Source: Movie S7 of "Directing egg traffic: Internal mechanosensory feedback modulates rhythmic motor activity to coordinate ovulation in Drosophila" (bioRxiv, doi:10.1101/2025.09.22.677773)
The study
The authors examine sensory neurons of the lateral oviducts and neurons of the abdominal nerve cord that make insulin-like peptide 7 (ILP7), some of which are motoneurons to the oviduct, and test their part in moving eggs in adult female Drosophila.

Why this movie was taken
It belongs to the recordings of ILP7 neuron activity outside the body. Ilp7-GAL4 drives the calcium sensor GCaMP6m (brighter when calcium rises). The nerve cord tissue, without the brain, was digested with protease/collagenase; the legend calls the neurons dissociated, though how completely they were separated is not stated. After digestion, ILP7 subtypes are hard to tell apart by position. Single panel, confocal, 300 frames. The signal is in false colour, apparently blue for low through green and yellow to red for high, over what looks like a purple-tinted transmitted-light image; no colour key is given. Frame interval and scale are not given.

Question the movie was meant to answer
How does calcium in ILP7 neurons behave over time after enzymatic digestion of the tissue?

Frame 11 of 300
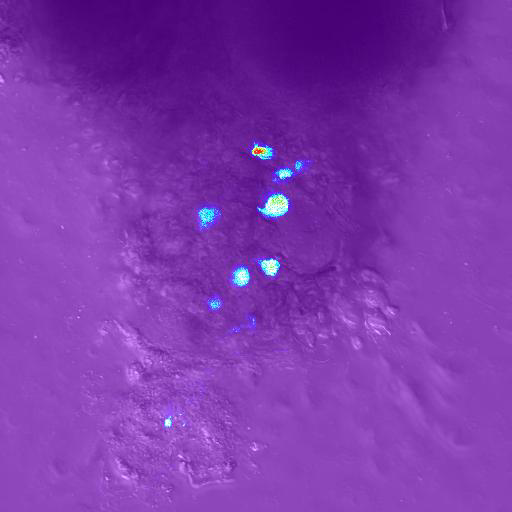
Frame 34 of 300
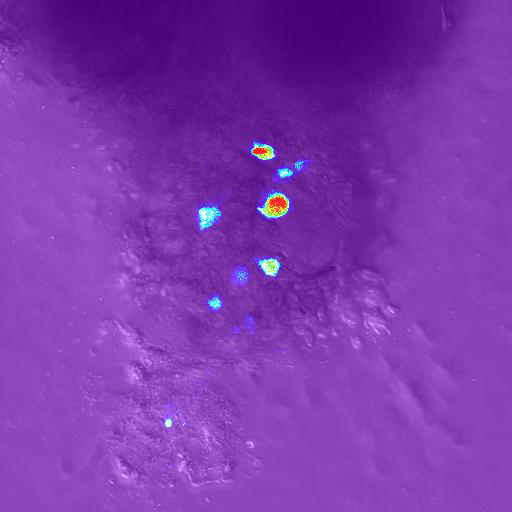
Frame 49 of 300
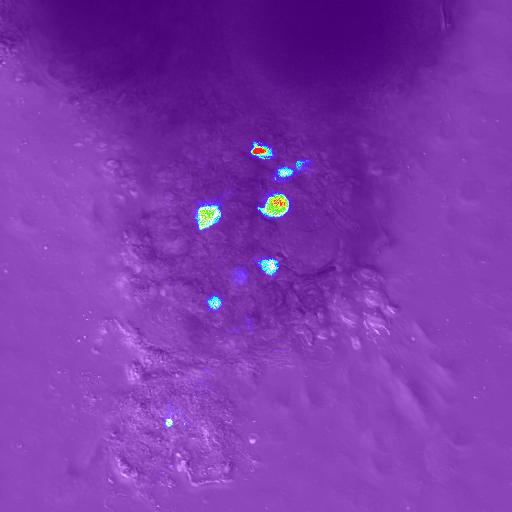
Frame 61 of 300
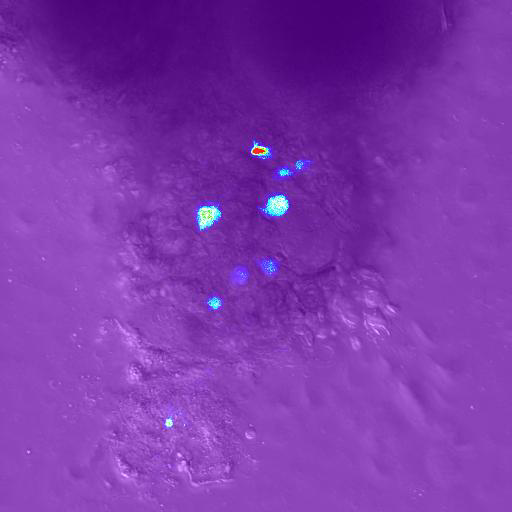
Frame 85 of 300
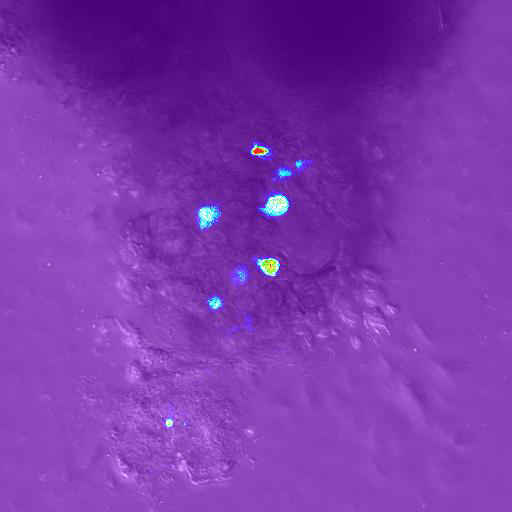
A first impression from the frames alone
Distant neurites light up on the round soma's upstrokes and go dark before that soma has cleared its calcium. Frames show: the neurites appear when the round soma is rising (frames 11, 77, 85, 112, 132, 137, 167, 180-190, 206, 247, 265, 282). They are dark or nearly so when it is falling or low (61-69, 101-103, 154-163), and they fade before the soma does (148). They do not follow the two mid-sized somata or the small soma, all of which lie closer; the mid-sized plateau at 214-231 leaves the branched end dim. Established: thin processes clear calcium faster than somata, so a neurite trace can mark firing more sharply than a soma trace. Inference: these may be the round neuron's own surviving arbor, invaded by each burst, so at least one neuron is not reduced to an isolated soma by digestion. They could instead belong to another neuron sharing its drive. If the neurite trace marks firing, the long soma plateaus may overstate how long the cell fires.

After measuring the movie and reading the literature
Distant nerve fibres track single cells after digestion
In one movie of enzyme-treated fly nerve tissue, a thin branch about four cell widths from one egg-laying-circuit cell brightened with every one of that cell's 15 calcium peaks and dimmed about three times faster, and fibre patches nearby matched three other cells, so some of these cells have probably kept working branches.

The test that would settle ownership, labelling one cell or cutting the branch while imaging both ends, cannot be run here. A visible link between branch and soma was looked for and not found. What follows is timing evidence from one movie.

The question was whether ILP7 neurons keep their own rhythm after digestion. The first reader noticed a faint branch, far from a large round soma, that lit as that soma's calcium rose and darkened before the soma cleared.

The pixels bear this out. The branch lies about 115 px away. All 15 of the soma's peaks come with a branch peak, against at most 73% under time shifts; 15 of 19 branch peaks are followed by a soma peak, so 4 are not. The branch follows the soma's leak-corrected rise at r=0.87, with a shift maximum of 0.23, in both halves. At 13 of 13 branch offsets the soma still holds 65-89% of its peak. At equal soma level the branch is brighter on the rise in 7 of 7 bins, which a display threshold would not produce. It decays in about 2-3 frames, the soma in 7-8.

One correction matters. The reader took the neurites as one unit. They are a composite: one neighbouring patch follows the right mid-sized soma and another the small soma, and a short process follows the triangular soma. The last is not separable from its soma's edge. The other four of eight somata have no convincing match. The main somata are nearly independent of one another, so it is simplest to read each process as its own cell's. I put this at about 80% for the round cell; a hidden coupled cell is the main rival.

Faster clearance in thin processes would explain the timing but was not tested. A lead of about one frame appears in 2 of 4 pairs and does not show where bursts start. That soma plateaus overstate firing is weakly supported: 38% of frames above half-maximum for the branch, 46% for the soma, with no spikes recorded.

The paper's Figure 6F traces match, by eye, three somata of this movie, and its text allows network contributions. I found no mention of neurites. Nearest in print is spontaneous activity in dissociated fly neurons with neurites, with compartment timing known from other cells. This is a new case of a known kind: a caveat that 'dissociated' here need not mean isolated somata.

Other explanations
1. The branch belongs to a hidden ILP7 neuron, out of plane, tightly coupled to the round cell. For: no visible link, a lead of about 1 frame that also fits an input fibre, and coupled Drosophila neurons in culture (PMC12062127). Against: no pair among six visible somata is coupled, and each further process would need its own hidden partner. About 17%; labelling or cutting would be needed to exclude it.
2. Compression, focus, flicker or display threshold. For: chroma blocks surround the somata. Against, for the bright branch: 115 px away, dark gap, flat controls, other somata unmatched, rise/fall difference. The gap is also near zero for the small-soma patch (r -0.09 to 0.18) and faint for the right mid-sized patch (r 0.28-0.40, change about 1 unit against 9.7 in the patch). About 3% for the bright branch; a real possibility for the triangular process.
3. Shared drive to unconnected cells: disfavoured by the uncorrelated somata; counted within rival 1.

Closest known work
Nearest: PMC12062127 (opened, passages). Dissociated Drosophila projection neurons with regrown neurites show spontaneous calcium transients, synchronous between cells in contact and dependent on Inx7. Same: active fly neurons with processes after dissociation. Differs: signals averaged over somata, no soma-neurite comparison in the passages read.

PMC9795003 (opened, passages): hippocampal neurons in culture; depolarisation calcium signals develop faster in dendrites, larger and slower in somata. Same kind of compartment difference; other cell, dye and stimulus.

PMC4637366 (opened, passages): isolated larval fly CNS; calcium imaged in motor neuron neurites and signals follow nerve spiking. No digestion.

PMC5818553 (opened, passages): GCaMP in fly motor terminals reflects residual calcium and clearance, a caution against reading it as spikes.

PMC4107854 (search result only): model in which surface-to-volume ratio sets dendritic calcium.

Left as new: that in this digested ILP7 preparation, processes tens to over a hundred pixels away still follow particular somata, and resolve bursts more sharply than the published soma traces.

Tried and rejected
- Display floor as cause of early fading: rejected, rise exceeds fall at equal level in 7 of 7 bins.
- Colour-scale nonlinearity: match survives power warps.
- Other somata as source of the bright branch: rejected.
- Bleed from the soma: dark gap for the round and small pairs, faint for the right mid-sized, not excluded for the triangular.
- Exactly repeated frames: none.
- A continuous lit path to the round soma: looked for, not found.
- Processes for the left mid-sized, top and two upper somata: none convincing.
- A consistent neurite lead: only 2 of 4 pairs.
- My first report said the rise/fall ratio was 2 to 4; the brightest bin is 1.6.
- A check returned nothing and was rerun as a check.

